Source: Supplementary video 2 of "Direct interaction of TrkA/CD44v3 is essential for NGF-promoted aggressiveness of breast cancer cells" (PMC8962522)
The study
The authors examine how TrkA and the CD44 variant CD44v3 associate when cells receive nerve growth factor (NGF), and test peptides copying parts of CD44v3 on cell signalling and behaviour.

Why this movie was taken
It is the peptide P4 condition; a companion movie uses a scrambled control peptide. Live human MDA-MB-231 breast cancer cells expressing kinase-dead TrkA, which cannot be phosphorylated, carry a FRET biosensor for the GTPase RhoA. They are treated with P4, which copies the C-terminal end of the v3 segment, and with NGF. Colour is biosensor FRET signal, from blue (low) to white (high); higher means more active RhoA. Confocal, 63x objective. The red-framed inset appears to enlarge the white box. The printed clock runs from -30 to 29 min, about 1 min per distinct frame; zero is probably NGF addition, but this is not stated. Scale bar 10 µm. The peptide label is not in the frames; it comes from the caption and file number.

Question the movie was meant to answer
In cells given P4, does the RhoA biosensor signal change over time around NGF treatment, and if so, where in the cell?

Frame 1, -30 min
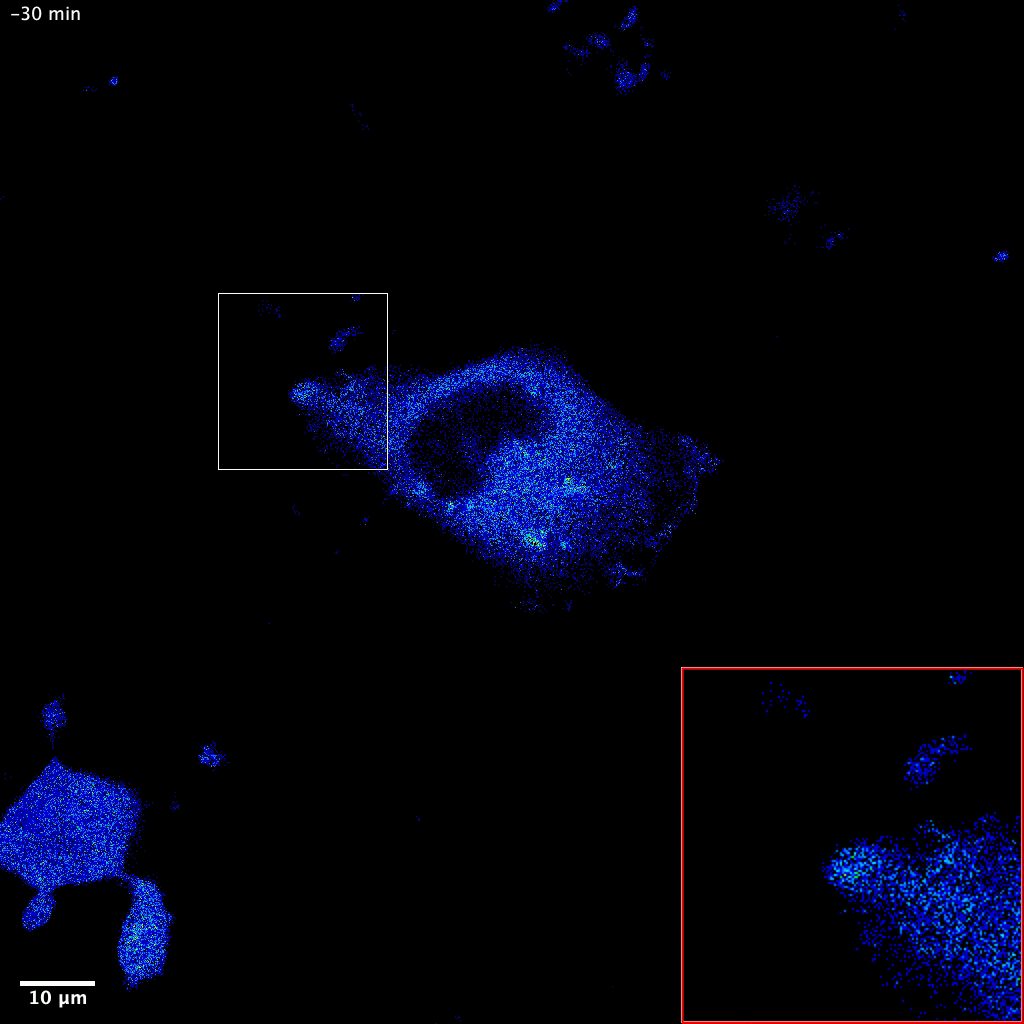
RhoA biosensor signal in this breast cancer cell is mostly near the low end of the display before the probable addition of NGF. RhoA is a molecular switch: exchange factors load it with GTP, and GTPase-activating proteins turn it off. In its active form it drives actomyosin contraction through ROCK and actin assembly through formins, so where it is active helps decide whether an edge protrudes or retracts. NGF normally signals through TrkA phosphorylation, but the TrkA expressed here is kinase-dead. Earlier work in these cells found that NGF still joins kinase-dead TrkA to CD44 within 5 min and raises RhoA further, from a level already elevated without NGF (PMC4496399), so the low signal here need not mean resting RhoA. The experiment presumably asks whether P4, by mimicking part of v3, interferes. The frame does not show whether P4 is already present.

The central cell is spread and elongated, with weak biosensor signal through its cytoplasm and little in the nucleus, from which the sensor is probably largely excluded. A few stronger patches lie beside the nucleus, perhaps on internal membranes where sensor collects. The tip of the narrow protrusion, enlarged in the inset, is slightly above its surroundings, while the broad, probably thin opposite margin is faint; cell thickness could contribute to both. A neighbouring cell with stalked lobes is similarly low. The small detached patches may be adherent cell remnants or processes crossing the focal plane.

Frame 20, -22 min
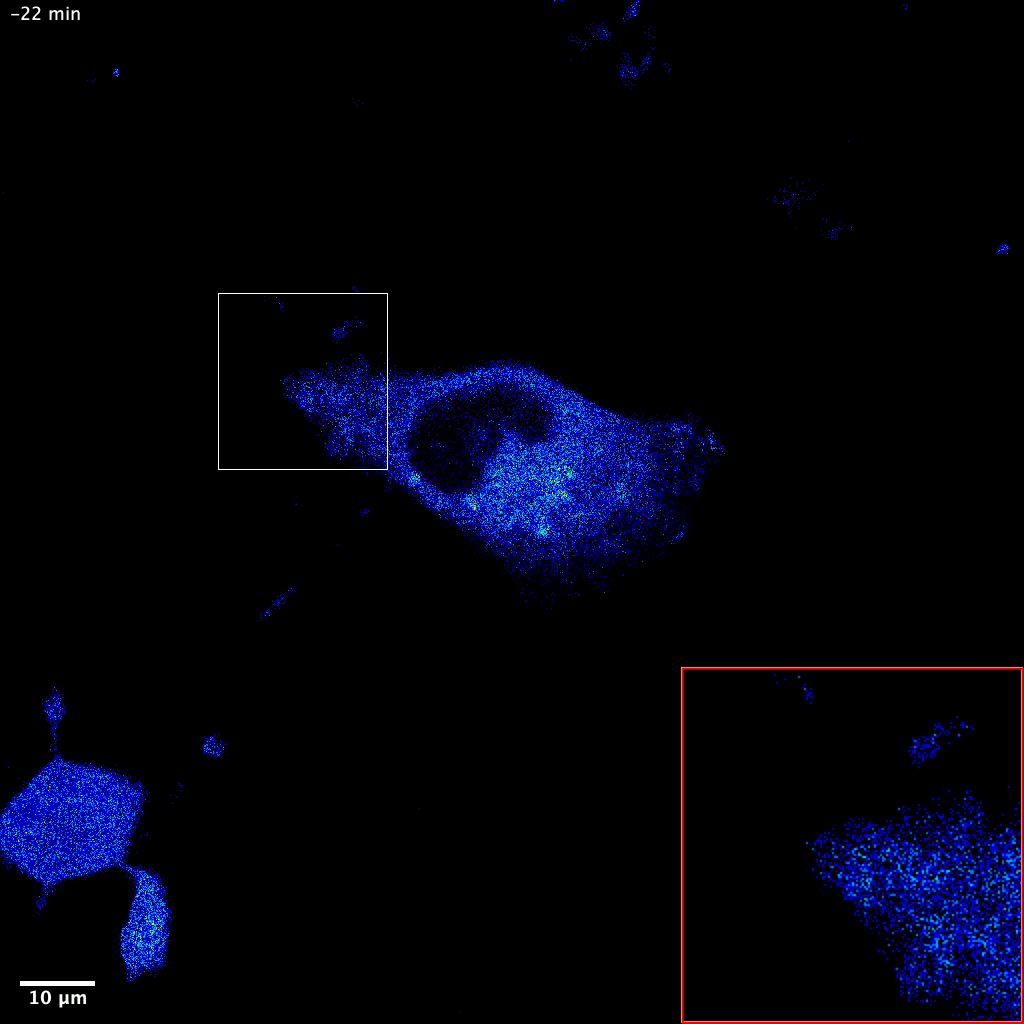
The cell is remodelling its edges while sensor signal stays low overall, so this shape change belongs to its baseline behaviour before the probable NGF addition. Its protrusion drew back about 1.5 µm by -28 min and then re-extended into a broader, ragged sheet, for a net gain of 1 µm or less. Rac- and Arp2/3-driven actin assembly, which this sensor does not report, most likely drives the spreading. The upper margin beside the nucleus has meanwhile drawn in by about 2 to 3 µm, without a clear local rise in biosensor signal.

The stronger signal at the protrusion tip nearly vanished at -27 min, returned by -25 and is now almost even with the sheet behind it. It was therefore not a stable RhoA zone, though thinning as the protrusion flattened could also lower it. The opposite end raised its own signal-rich lobe, clearest at -25 min, and lost it by -22, so brief local peaks are not special to the protrusion. The patches beside the nucleus shifted and changed in strength, which fits mobile membranes carrying sensor better than fixed sites of RhoA activation. In the neighbouring cell, one small stalked lobe has shrunk to a stub, through retraction or movement out of focus.

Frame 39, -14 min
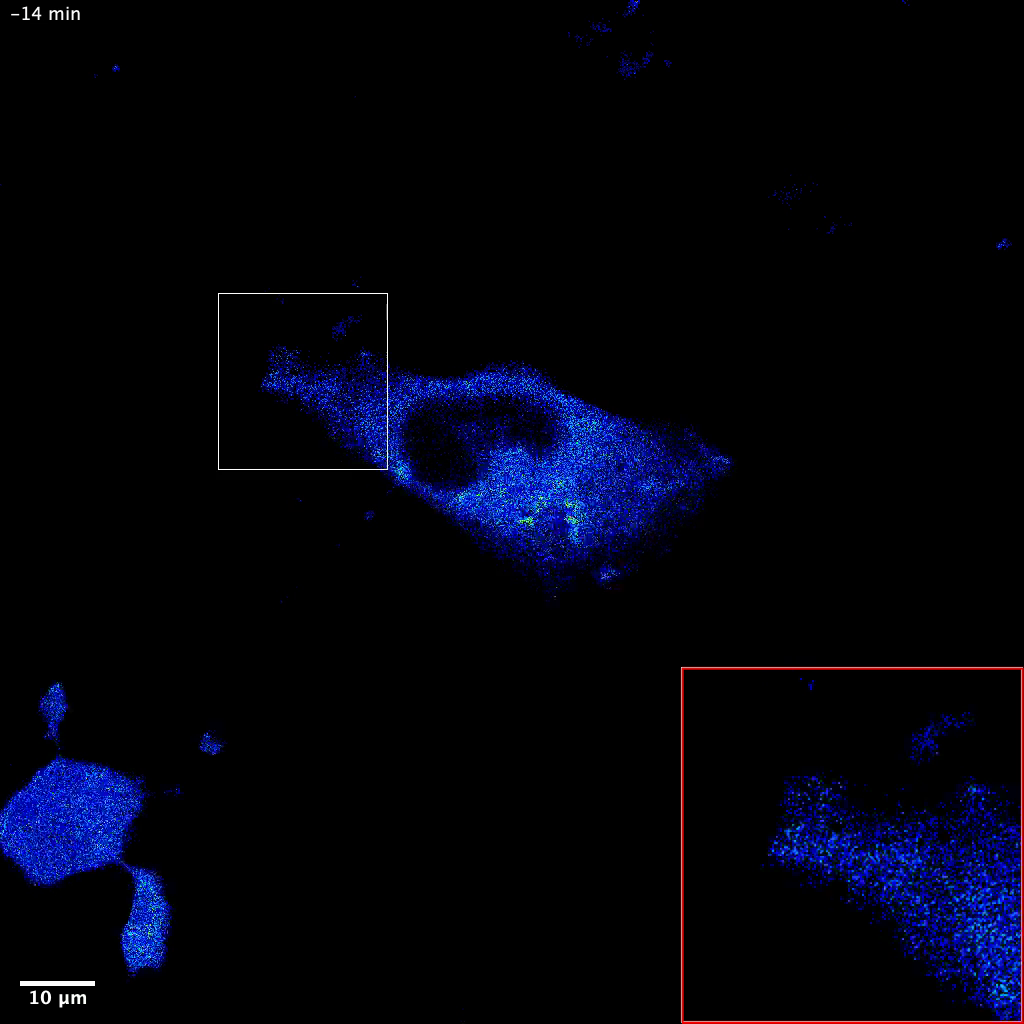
The cell keeps reshaping its protrusion, and a local rise in biosensor signal comes and goes at the tip before the probable NGF addition. Between about -21 and -17 min the tip gathered into a rounded knob with signal above the sheet behind it. By -14 min the knob had flattened into a squared, two-cornered end, its signal had faded, and the tip had advanced by 2 to 3 µm as the sheet's lower flank drew in.

The knob may mark a brief pulse of RhoA activity. In other migrating cells, RhoA is active at advancing edges as well as retracting ones. A thicker, bleb-like swelling holding more sensor would look similar, so the pulse remains uncertain. Either way, a similar transient after zero could not be credited to NGF on its own.

Signal elsewhere stays low, apart from the shifting patches beside the nucleus. The opposite margin has become more pointed, and the neighbour's remaining stub is gone from view.

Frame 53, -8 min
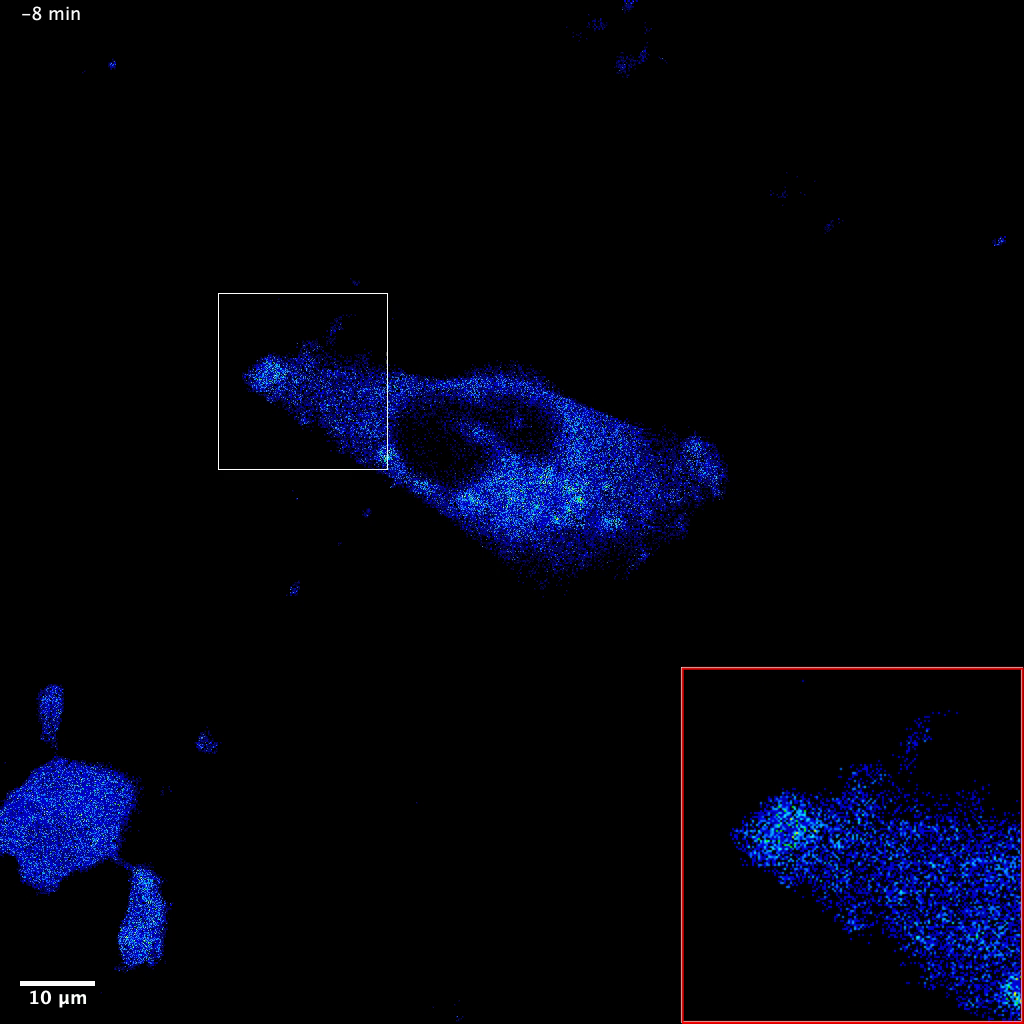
The cell builds a second signal-rich knob at its protrusion tip, still before the probable NGF addition, so local sensor peaks recur here without that stimulus. A rounded, modest tip at -13 min strengthened briefly at -11 and dimmed again at -10, while the tip advanced about 3 µm. The knob then brightened strongly from -9 to -8 min, just as advance stopped and the tip slipped back by less than 1 µm. The stronger signal therefore belongs to the end of extension rather than to extension itself. RhoA activation could be preparing the edge to contract; in fibrosarcoma cells, high active RhoA precedes retraction (PMC8942371). A tip that stops spreading would also thicken and concentrate sensor, so the rise is not proof of activation.

The pointed opposite margin has been replaced since about -9 min by a rounded lobe with slightly raised signal, so both ends are being remodelled. A small patch where the protrusion joins the cell body has shuttled back and forth and now lies about 2 to 3 µm toward the protrusion, as a moving membrane would.

The faint strand beside the protrusion joined the sheet for several minutes, which favours a process partly out of focus over a detached remnant.

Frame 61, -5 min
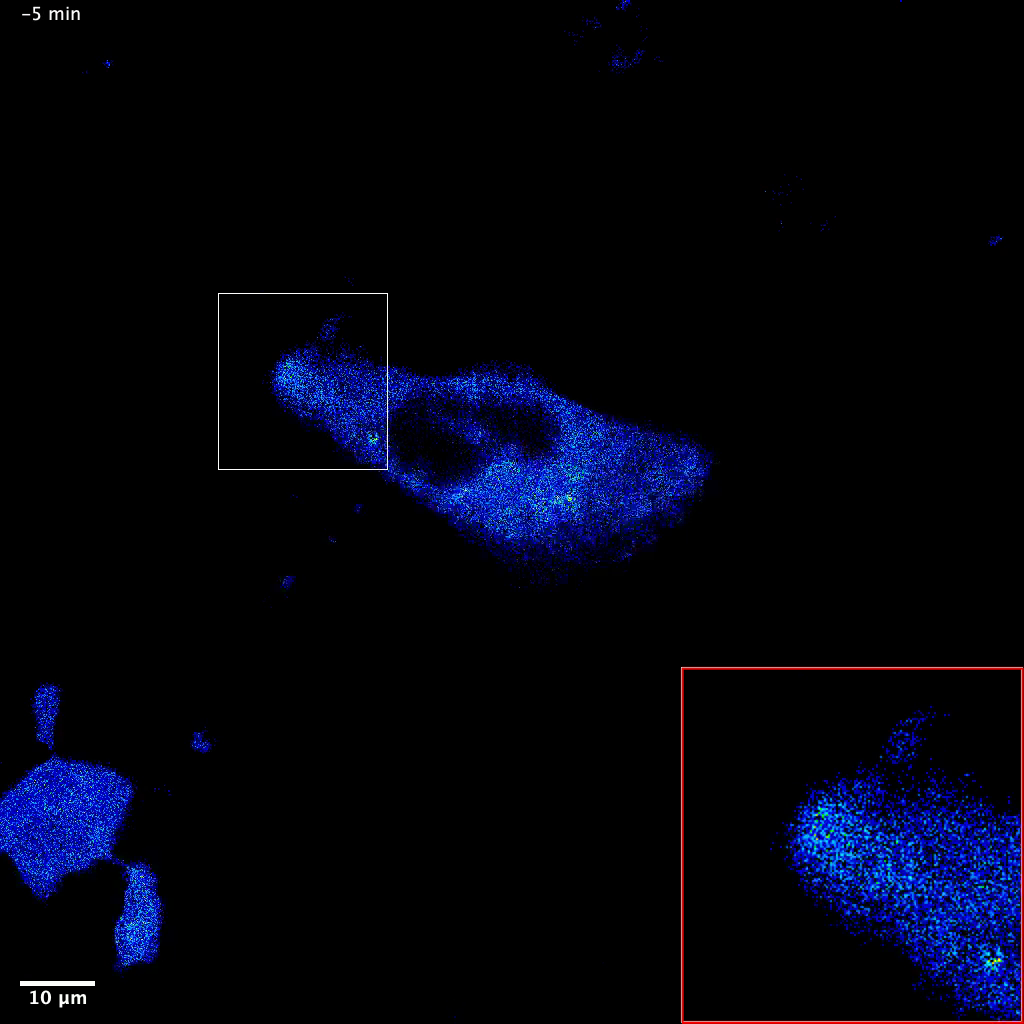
The cell withdraws its protrusion while sensor signal at the tip climbs further, reaching its strongest level so far at -7 to -6 min, during the fastest retraction. The tip pulled back about 4 µm, most of it between -8 and -6 min, then slowed. It became blunt and broad, with moderately raised signal reaching further into the sheet behind it by -5 min, when the peak had begun to ease. RhoA-driven actomyosin contraction through ROCK fits this timing, probably with loss of adhesion at the tip, but the shortened protrusion may also be thicker and hold more sensor.

The opposite end has drawn in by 1 to 2 µm and its lobe merged into the margin, where the raised signal of the lobe persisted. Signal therefore accompanies withdrawal at both ends, though more strongly at the protrusion.

The patch at the protrusion base moved about 3 to 4 µm toward the protrusion by -6 min and now lies inside the margin, opposite to the withdrawing tip, which favours a mobile membrane over an edge fold. All this still precedes the probable NGF addition.

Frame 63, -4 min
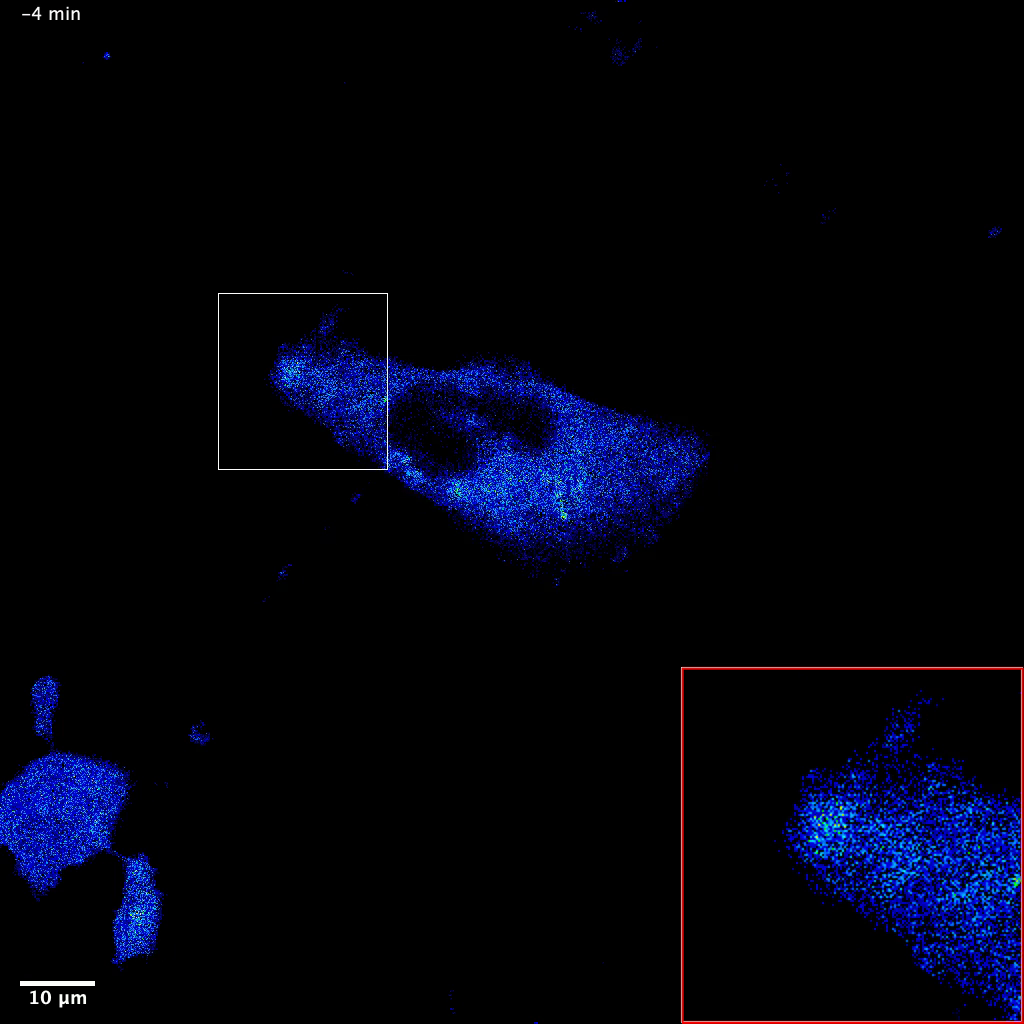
The protrusion has paused after its withdrawal: its tip holds position relative to the neighbouring cell and remnants, which share the field's shift of about 1 µm. The tip still carries raised sensor signal, now in a more compact spot, although it has stopped retracting. The signal therefore outlasts the fast retraction by a minute or so. Active RhoA could be holding tension there against adhesions, or the shortened tip could simply remain thick and hold more sensor. This pause neither breaks nor proves the contraction link suggested earlier.

The bright patch at the protrusion base is gone from where it was, and others now lie beside the nucleus and along the nearby margin. I cannot match them one to one; they fit sensor-carrying membranes moving within or through the focal plane. The opposite margin shows no clear net movement, and overall RhoA signal remains low before the probable NGF addition.

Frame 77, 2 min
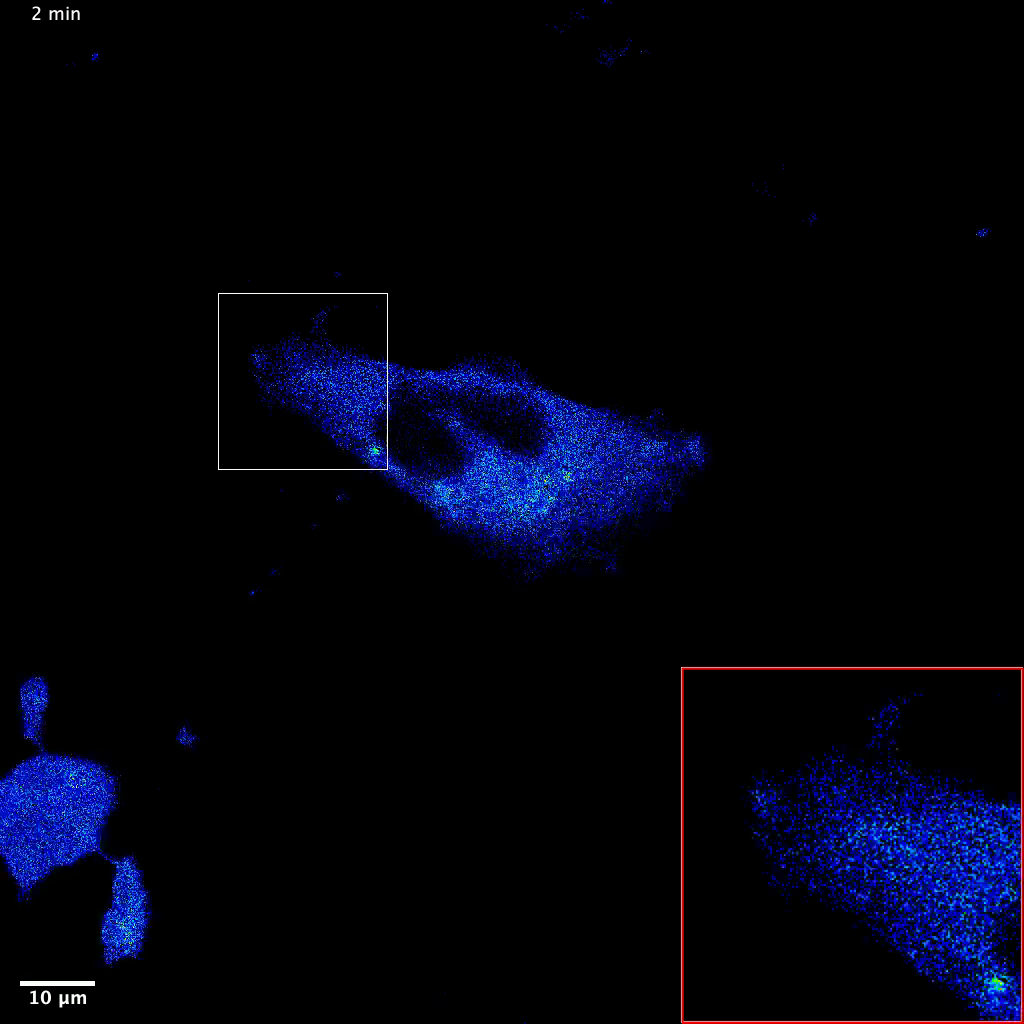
The cell flattens its protrusion tip across the probable moment of NGF addition, and the signal there falls rather than rises. The compact spot weakened from about -3 min, was still visible at 0 to 1 min, and by 2 min had given way to a dim, broad sheet with only a small, slightly brighter corner. Allowing for the drift shared with the neighbour, the tip drew back about 1 µm by 0 min, then put out a thin sheet of about 2 µm, most of it in the last minute, for a net gain of 1 to 1.5 µm. Local RhoA inactivation could allow such spreading, but a thinner sheet also holds less sensor. Because the decline began before zero, neither NGF nor P4 can be credited with starting it.

A bright patch on the margin at the protrusion base has been present since about -3 min, brightest at -2, and shuttles by 1 to 3 µm. It was there before zero, so it is more likely sensor-carrying membrane than a response. The opposite end extends by up to 1 µm with a small, slightly brighter lobe, while the adjoining lower edge pushed out ragged folds at 0 to 1 min that have partly drawn in. Two minutes show no cell-wide RhoA rise, but a slower response remains possible.

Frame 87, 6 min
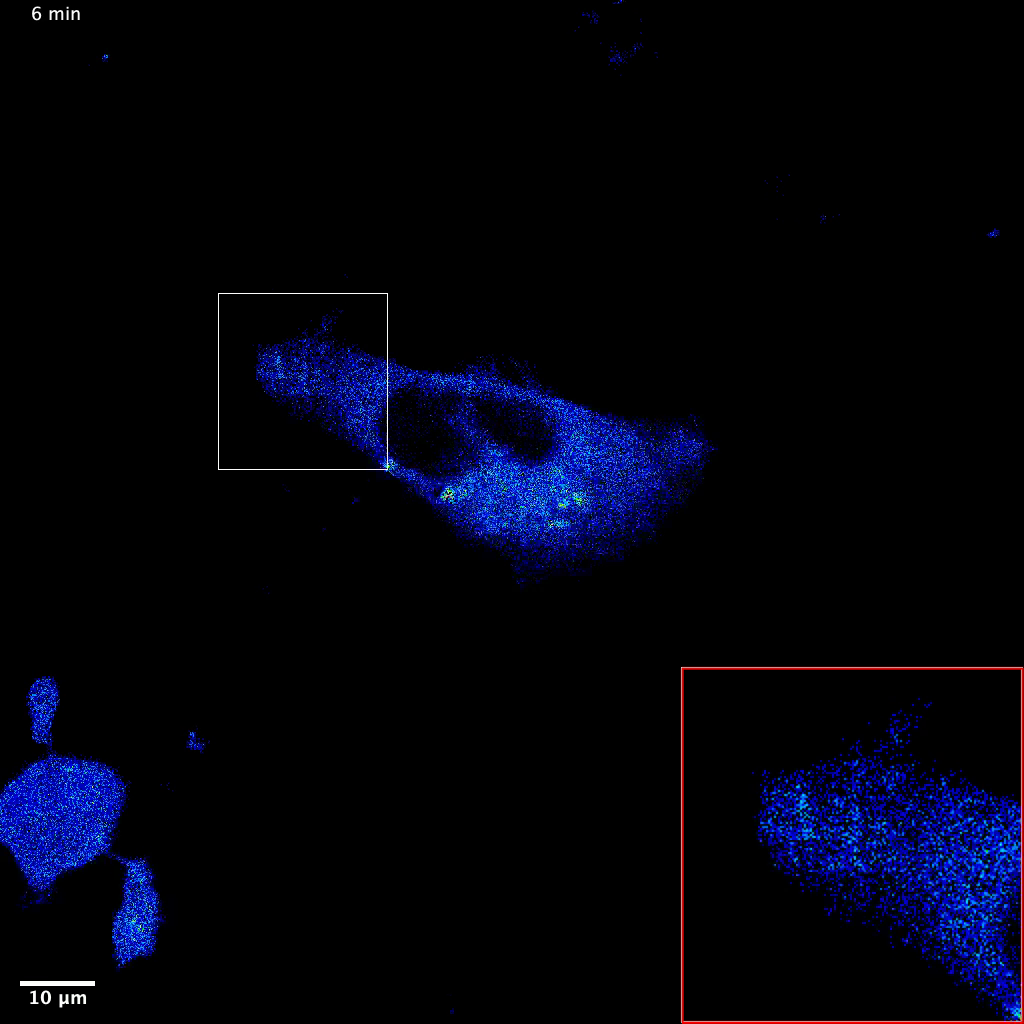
The cell rebuilds a small signal-rich tip on its protrusion after the probable NGF addition, but the peak is no stronger than those seen at baseline. The dim sheet narrowed into a weakly raised knob by 3 min, became concave and two-cornered by 4 to 5 min, then filled into a blunt end at 6 min with modest signal just behind its edge. Allowing for drift, the tip gained about 1 µm by 5 min and kept only about half of it. This looks like the earlier cycle of edge remodelling continuing, so it shows no clear NGF-driven RhoA response, and one cell cannot show whether P4 prevents one.

The lower margin put out ragged folds again at 3 to 4 min and then settled into a smooth, faint edge, probably by actin-driven remodelling without a visible RhoA peak. The patch at the protrusion base moved out toward the protrusion until 4 min, then back along the margin, ending weaker and about 2 µm nearer the cell body, supporting mobile, sensor-carrying membrane. Patches beside the nucleus became more compact and brighter from about 4 min, but patches as bright appeared well before zero, so local RhoA activation there remains a guess.

